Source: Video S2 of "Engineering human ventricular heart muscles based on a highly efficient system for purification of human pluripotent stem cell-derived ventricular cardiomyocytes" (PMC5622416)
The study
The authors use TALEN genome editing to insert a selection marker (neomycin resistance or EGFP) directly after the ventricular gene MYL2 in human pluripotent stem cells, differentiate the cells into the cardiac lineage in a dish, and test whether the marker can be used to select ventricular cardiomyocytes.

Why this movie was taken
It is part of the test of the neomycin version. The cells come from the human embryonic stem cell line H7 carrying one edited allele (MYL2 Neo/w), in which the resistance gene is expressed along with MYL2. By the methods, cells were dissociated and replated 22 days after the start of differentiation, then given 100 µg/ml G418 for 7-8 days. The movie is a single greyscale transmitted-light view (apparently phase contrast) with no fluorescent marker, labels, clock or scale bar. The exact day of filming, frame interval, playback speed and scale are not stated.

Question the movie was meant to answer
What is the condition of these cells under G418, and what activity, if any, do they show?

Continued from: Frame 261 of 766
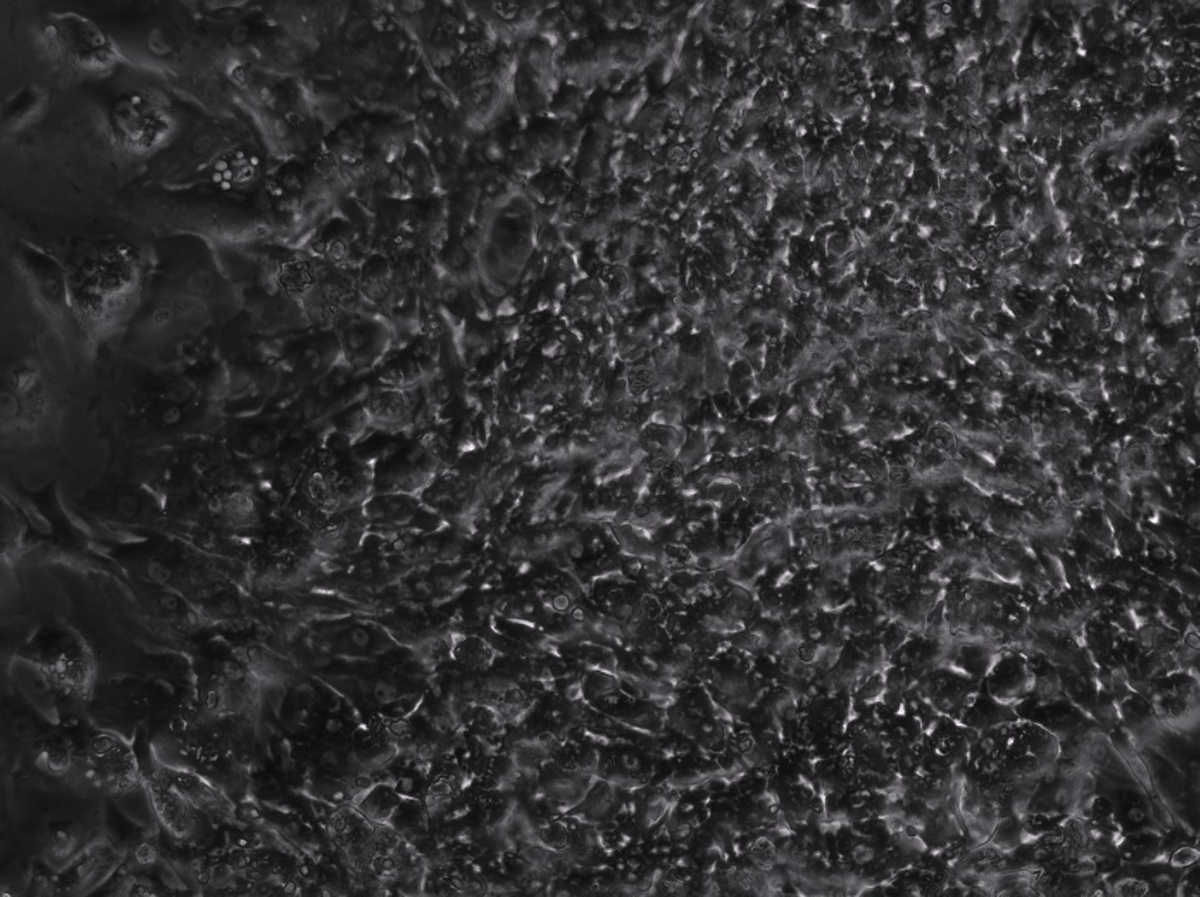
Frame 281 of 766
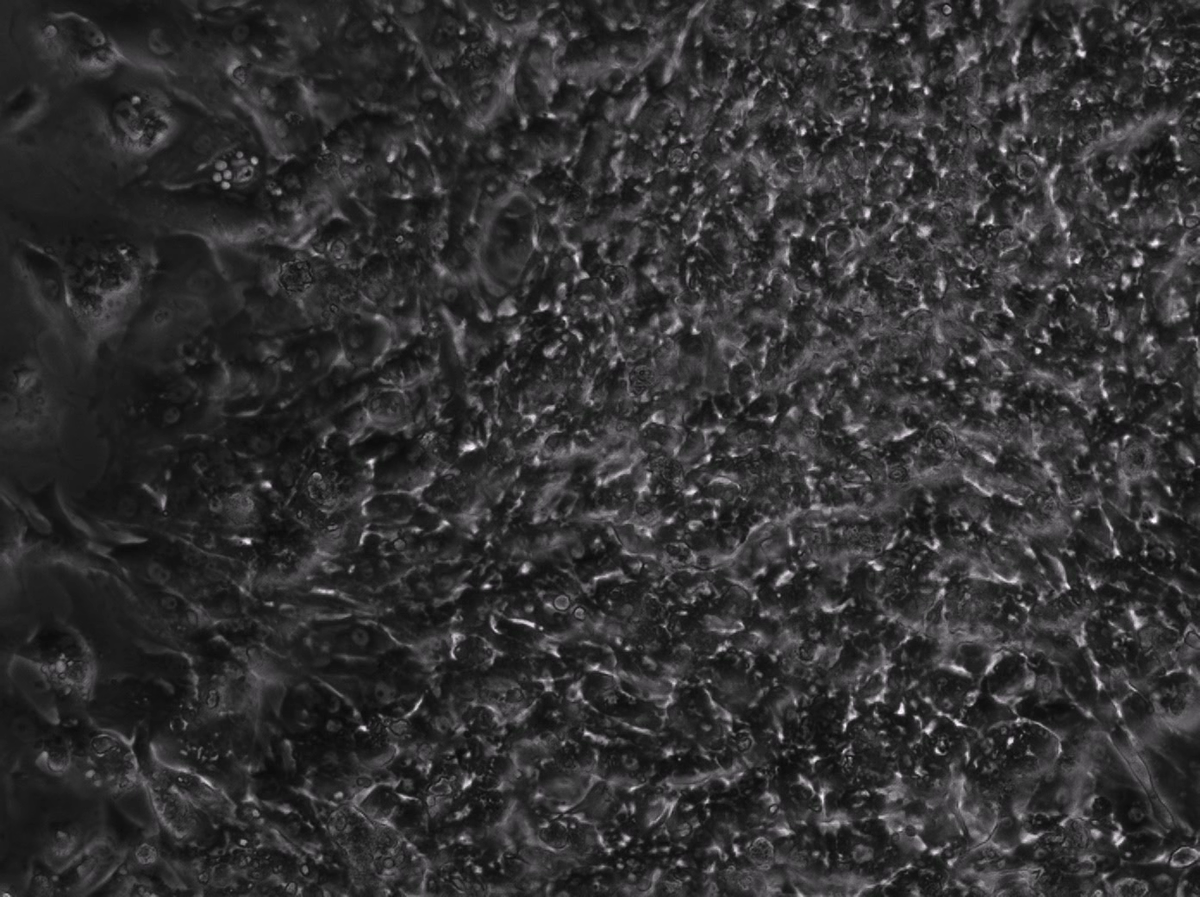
The sheet carries its second contraction to full strength. Borders in the dense region keep moving toward their common centre, fast over the first eight to ten frames and then more slowly, until they level off near the end of the interval. The large rounded cell loses its smooth outline and becomes angular, and the nearby strand and borders are drawn with it. The spread granular cells at the margin hold nearly still, which argues against stage movement.

If playback is near real time, most of the shortening takes about a third of a second and the rest is a slow approach to a plateau. That fits calcium-triggered cross-bridges working against stiff adhesions and neighbours, where force can go on building after movement has nearly stopped. Cells next to the sparse margin reach their limit a little later than the core, because they are excited later or are pulled passively through slack tissue. The round cell is probably squeezed by its neighbours. Relaxation is not yet visible, and contraction alone would not prove ventricular identity.

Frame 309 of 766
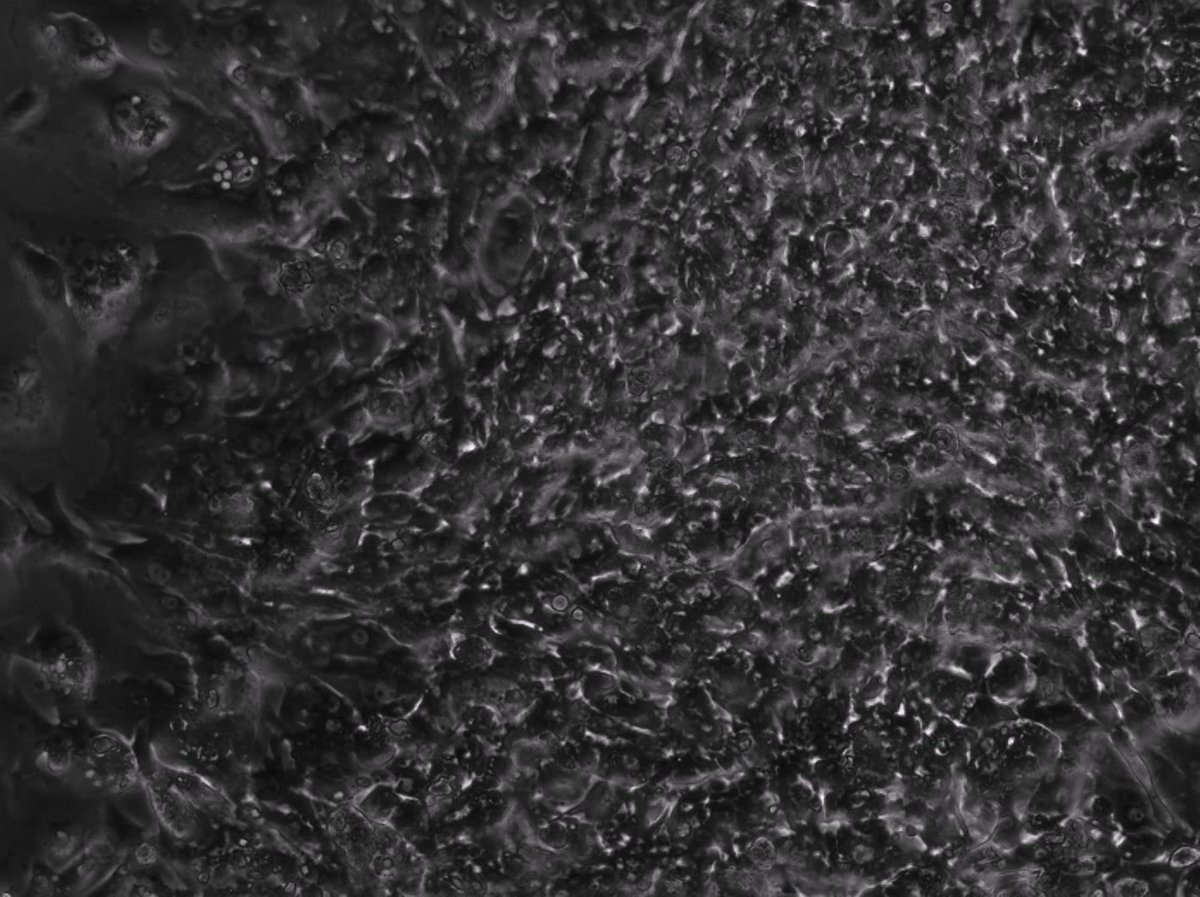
The sheet first holds its contraction for about ten frames and then relaxes, in a second cycle that copies the first. From about frame 291 the dense borders ease outward, passing half-way near frame 303, and they are still moving when the interval ends. The large round cell that had become angular is filling out again. The spread granular cells at the margin stay put, making stage movement or a general focus change unlikely.

The end of the dense region farthest from the sparse margin has already been carried past its resting position, as in the first beat, while cells near the margin still keep much of their displacement. Tension therefore does not fall evenly across the layer.

If playback is near real time, the main release takes about half a second, slower than the rise. That fits sarcomeres letting go as calcium is pumped back into the sarcoplasmic reticulum and out of the cell, while elastic adhesions restore shape. Rhythm, ventricular identity and resistance remain unproven.

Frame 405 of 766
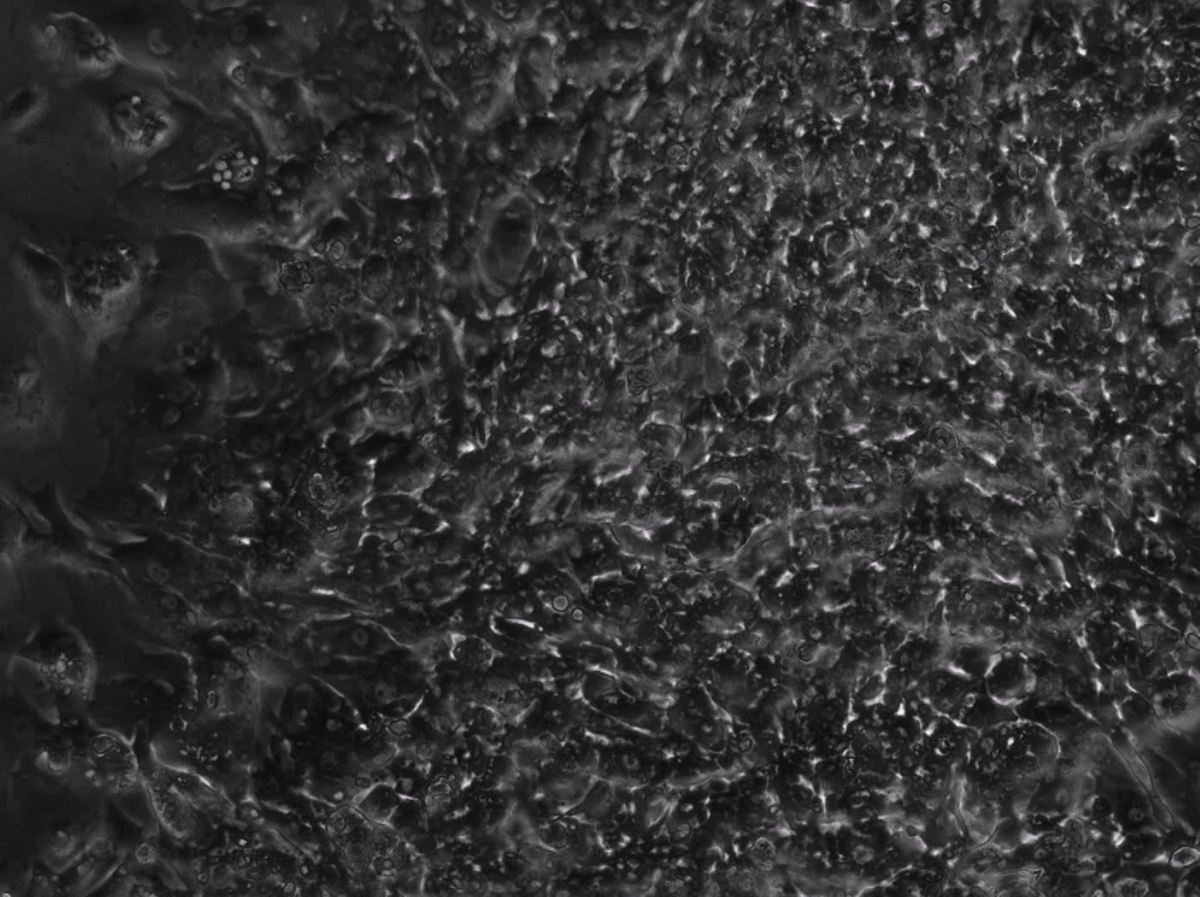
The sheet finishes relaxing and then rests. For roughly the first 40 frames the tail of the second beat is still running off: the far end of the dense region slides back from its overshoot, and cells near the sparse margin give up the last of their displacement. After that, the round cell keeps its full, smooth outline, and borders and the elongated strand hold their positions.

The active part of each contraction lasts about 40 frames at half height, so another beat of that size could not be missed here. If playback is near real time, the still part of the pause lasts about two seconds, with membranes probably polarised and cytosolic calcium low. The slow tail probably reflects viscous yielding of cells and matrix after the sarcomeres have already let go.

The return to the same resting shape after two beats supports elastic recoil rather than lasting damage. Slow pacing could reflect weak spontaneous depolarisation, cooling during filming or drug stress; these frames cannot separate them.

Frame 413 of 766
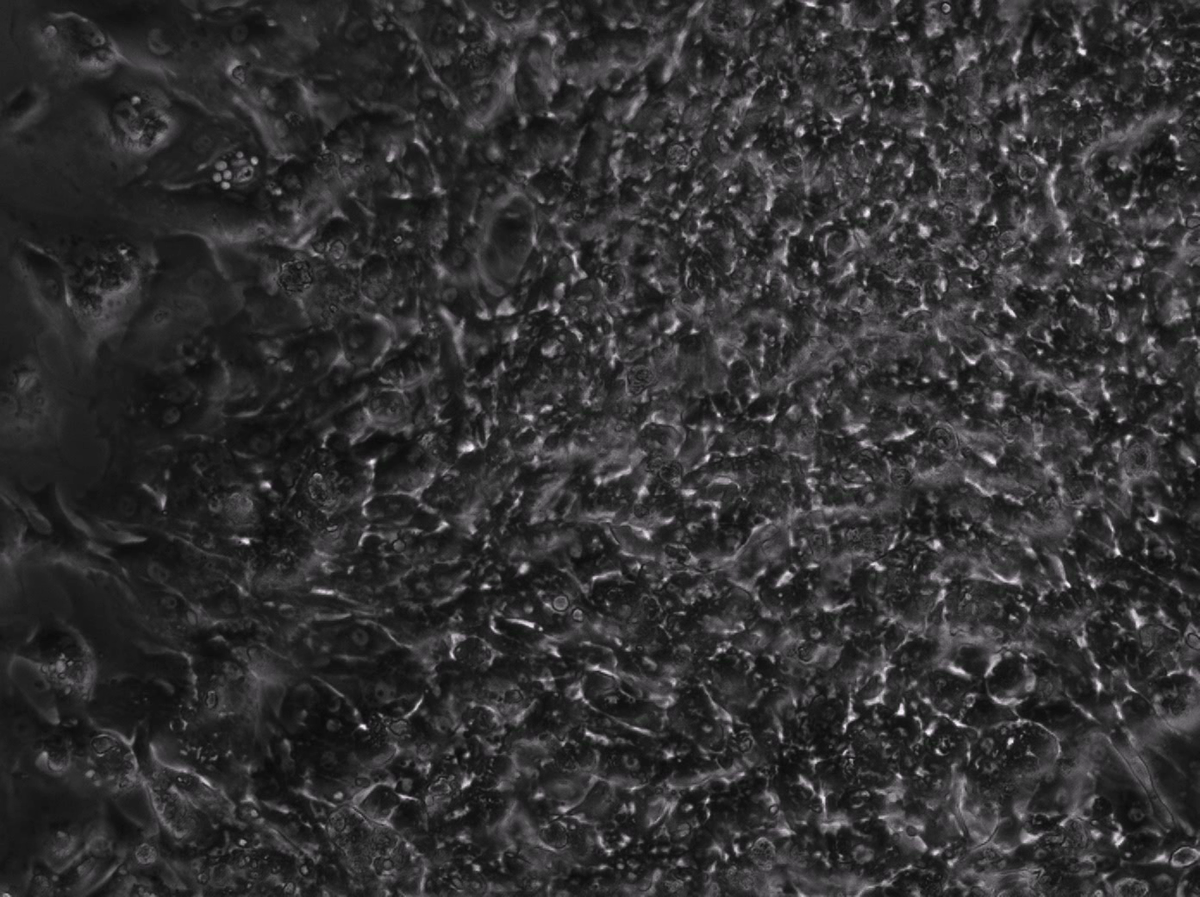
The sheet stays in its resting state, with no new contraction over these eight frames. The round cell that is squeezed during each beat keeps its smooth, full outline. Borders and ring-like profiles deep in the crowd hold their spacing, and the granular marginal cells do not move; differences in fine texture stay within flicker.

Both earlier contractions covered most of their travel within about ten frames, so another of similar strength starting early in this interval should already show. If playback is near real time, this adds only about a quarter of a second to the pause. The myocytes have probably not reached the threshold for another action potential, so cytosolic calcium remains low and myosin stays largely off actin. About 150 frames have passed since the second onset, close to the gap between the first two, so a regular sheet should beat again soon. So brief a pause tells us nothing about G418 resistance.

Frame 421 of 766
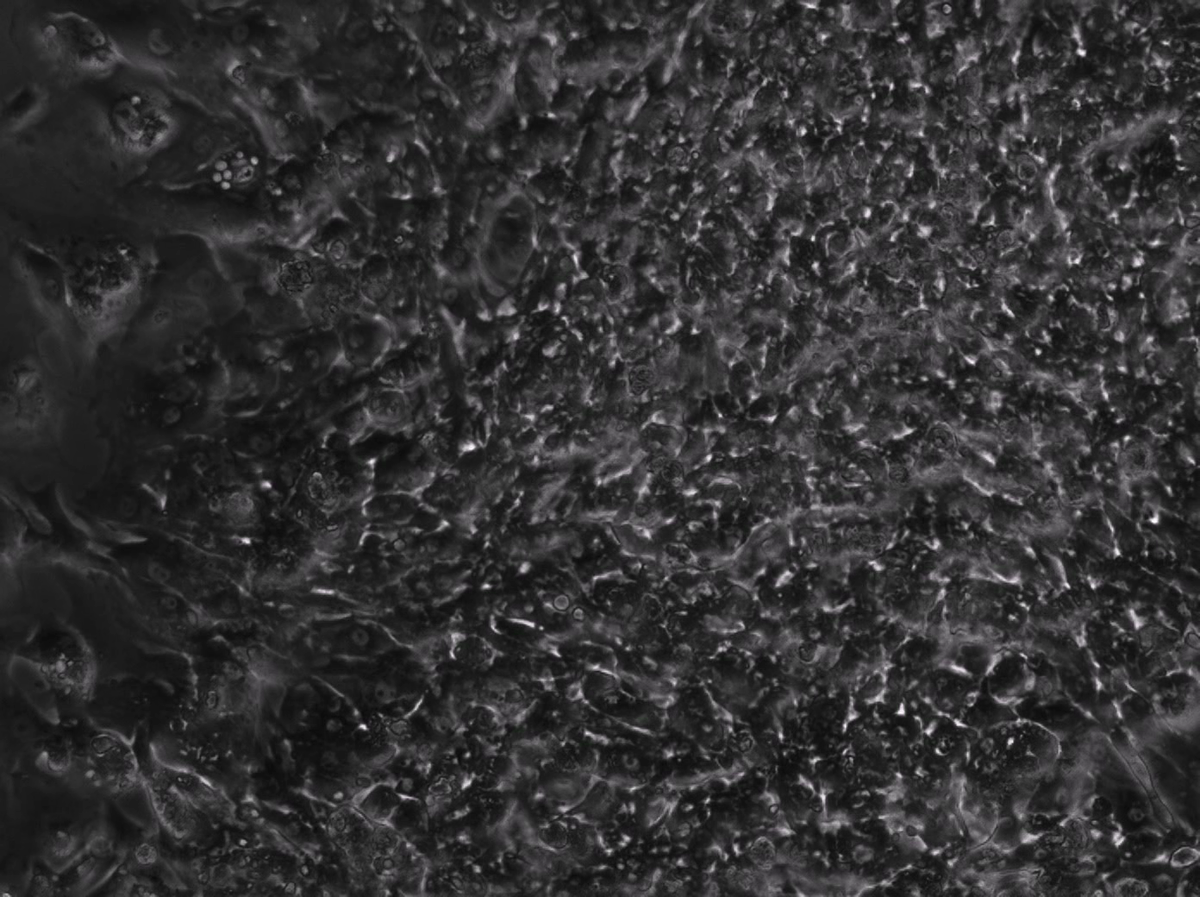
The sheet begins its third contraction. The dense region is still at rest two frames into the interval. By the end its borders have been drawn more than half-way toward the same central zone as before. The round cell begins to lose its even outline and the nearby strand is pulled with it, while the granular marginal cells hold nearly still. The same layer deforming in the same pattern for a third time means that the same myocytes are pulling, since focus drift would hardly repeat so exactly.

The onset falls about 158 frames after the second, which itself came about 162 frames after the first, or a little over five seconds each if playback is near real time. The beat is therefore slow and close to regular. A spontaneous action potential has probably reached threshold again and released calcium, and coupled neighbours may be shortening together. Relaxation is not yet visible, and the rhythm shows neither ventricular identity nor resistance.

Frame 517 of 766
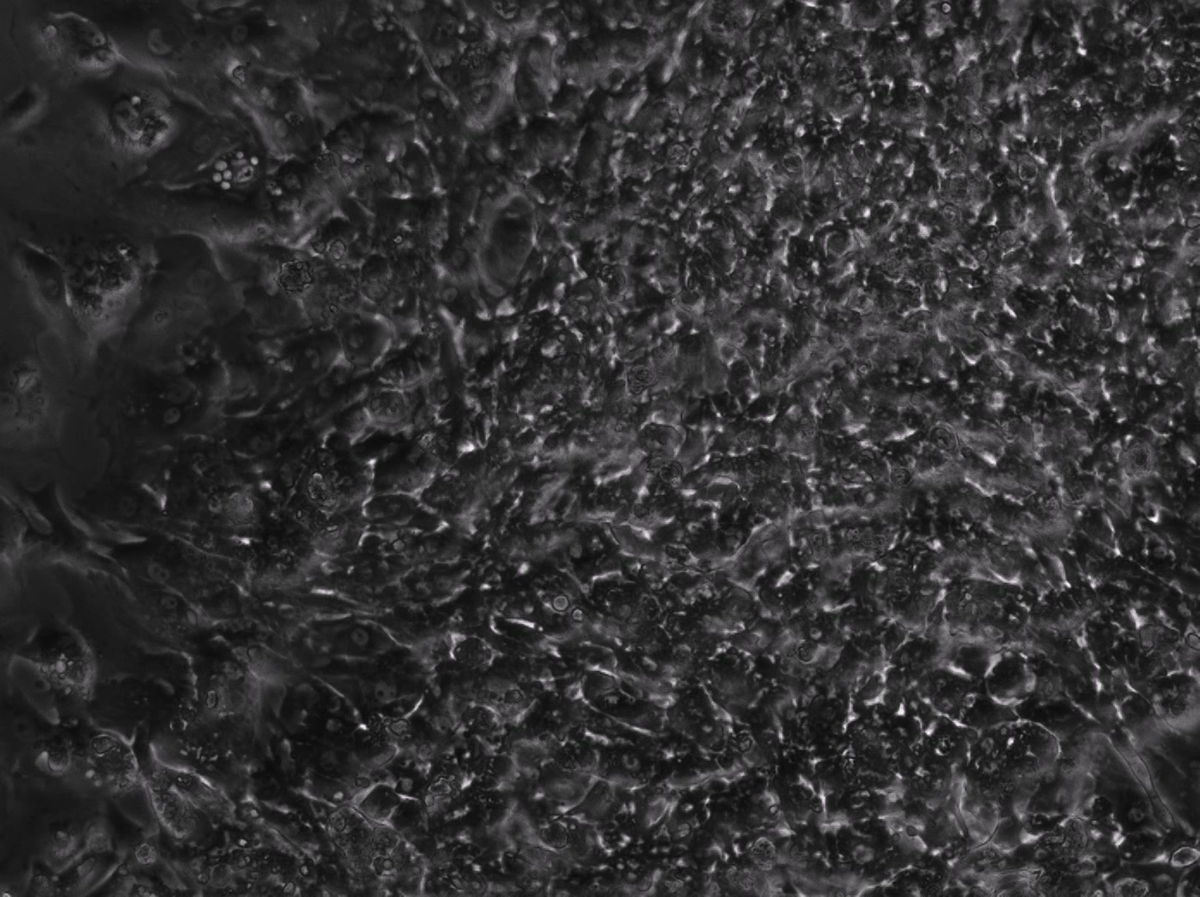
The sheet completes its third contraction and returns to rest. Shortening levels off near frame 440 and holds for about ten frames. The dense borders then ease back through half-way near frame 459, and most of the return in the core is over by about frame 465 to 470. The round cell, angular at the peak, is full and smooth again. As before, the far end of the dense region swings past its resting place before coming back, and cells near the sparse margin settle last. By about frame 510 the layer is still.

This repetition of the same uneven release points to a fixed property of the sheet, such as differences in calcium clearance, stiffness or outside pull, rather than chance. Calcium has probably been pumped back into the sarcoplasmic reticulum and out of the cell, releasing myosin from actin. Three beats of equal size, spaced about 160 frames apart, indicate working cardiomyocytes with steady pacing. On that spacing a fourth should start near frame 575.

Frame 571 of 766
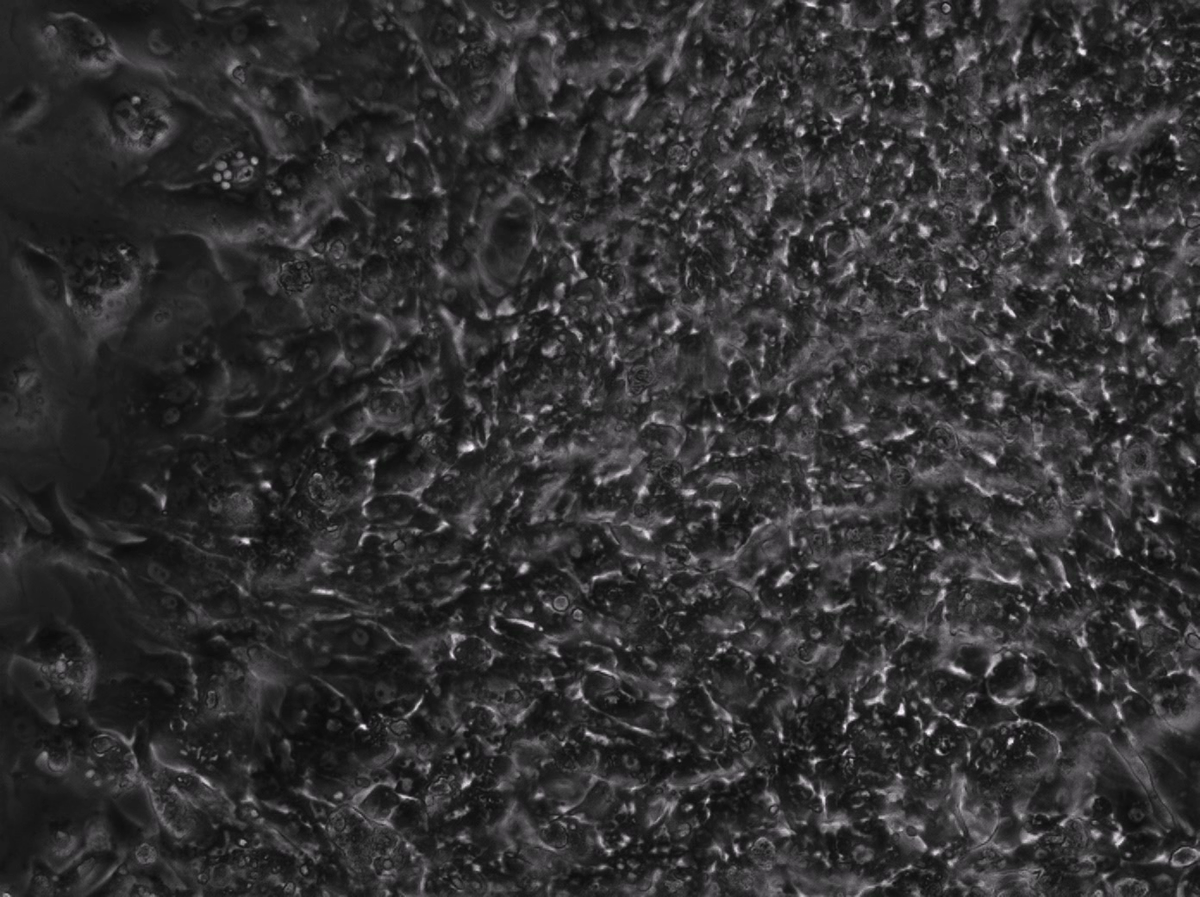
The sheet stays relaxed until the very end of this stretch. The round cell that is squeezed in each beat keeps its full, smooth outline, the adjacent strand and borders hold their resting spacing, and differences deep in the crowd stay within flicker. Only in the last frame do the dense borders make a first, faint shift in the direction of the earlier pulls, too small to count as a beat yet.

About 155 frames have now passed since the third onset began, in line with the gaps of about 162 and 158 before it, so the pause is neither long nor unexpected. If playback is near real time, the fully still part lasts about two seconds. The myocytes are probably in diastole, with cytosolic calcium low while pacing cells depolarise toward threshold. The resting layer keeps the shape it had between the earlier beats, so three contractions have left neither contracture nor visible loss of attachment in the dense region.

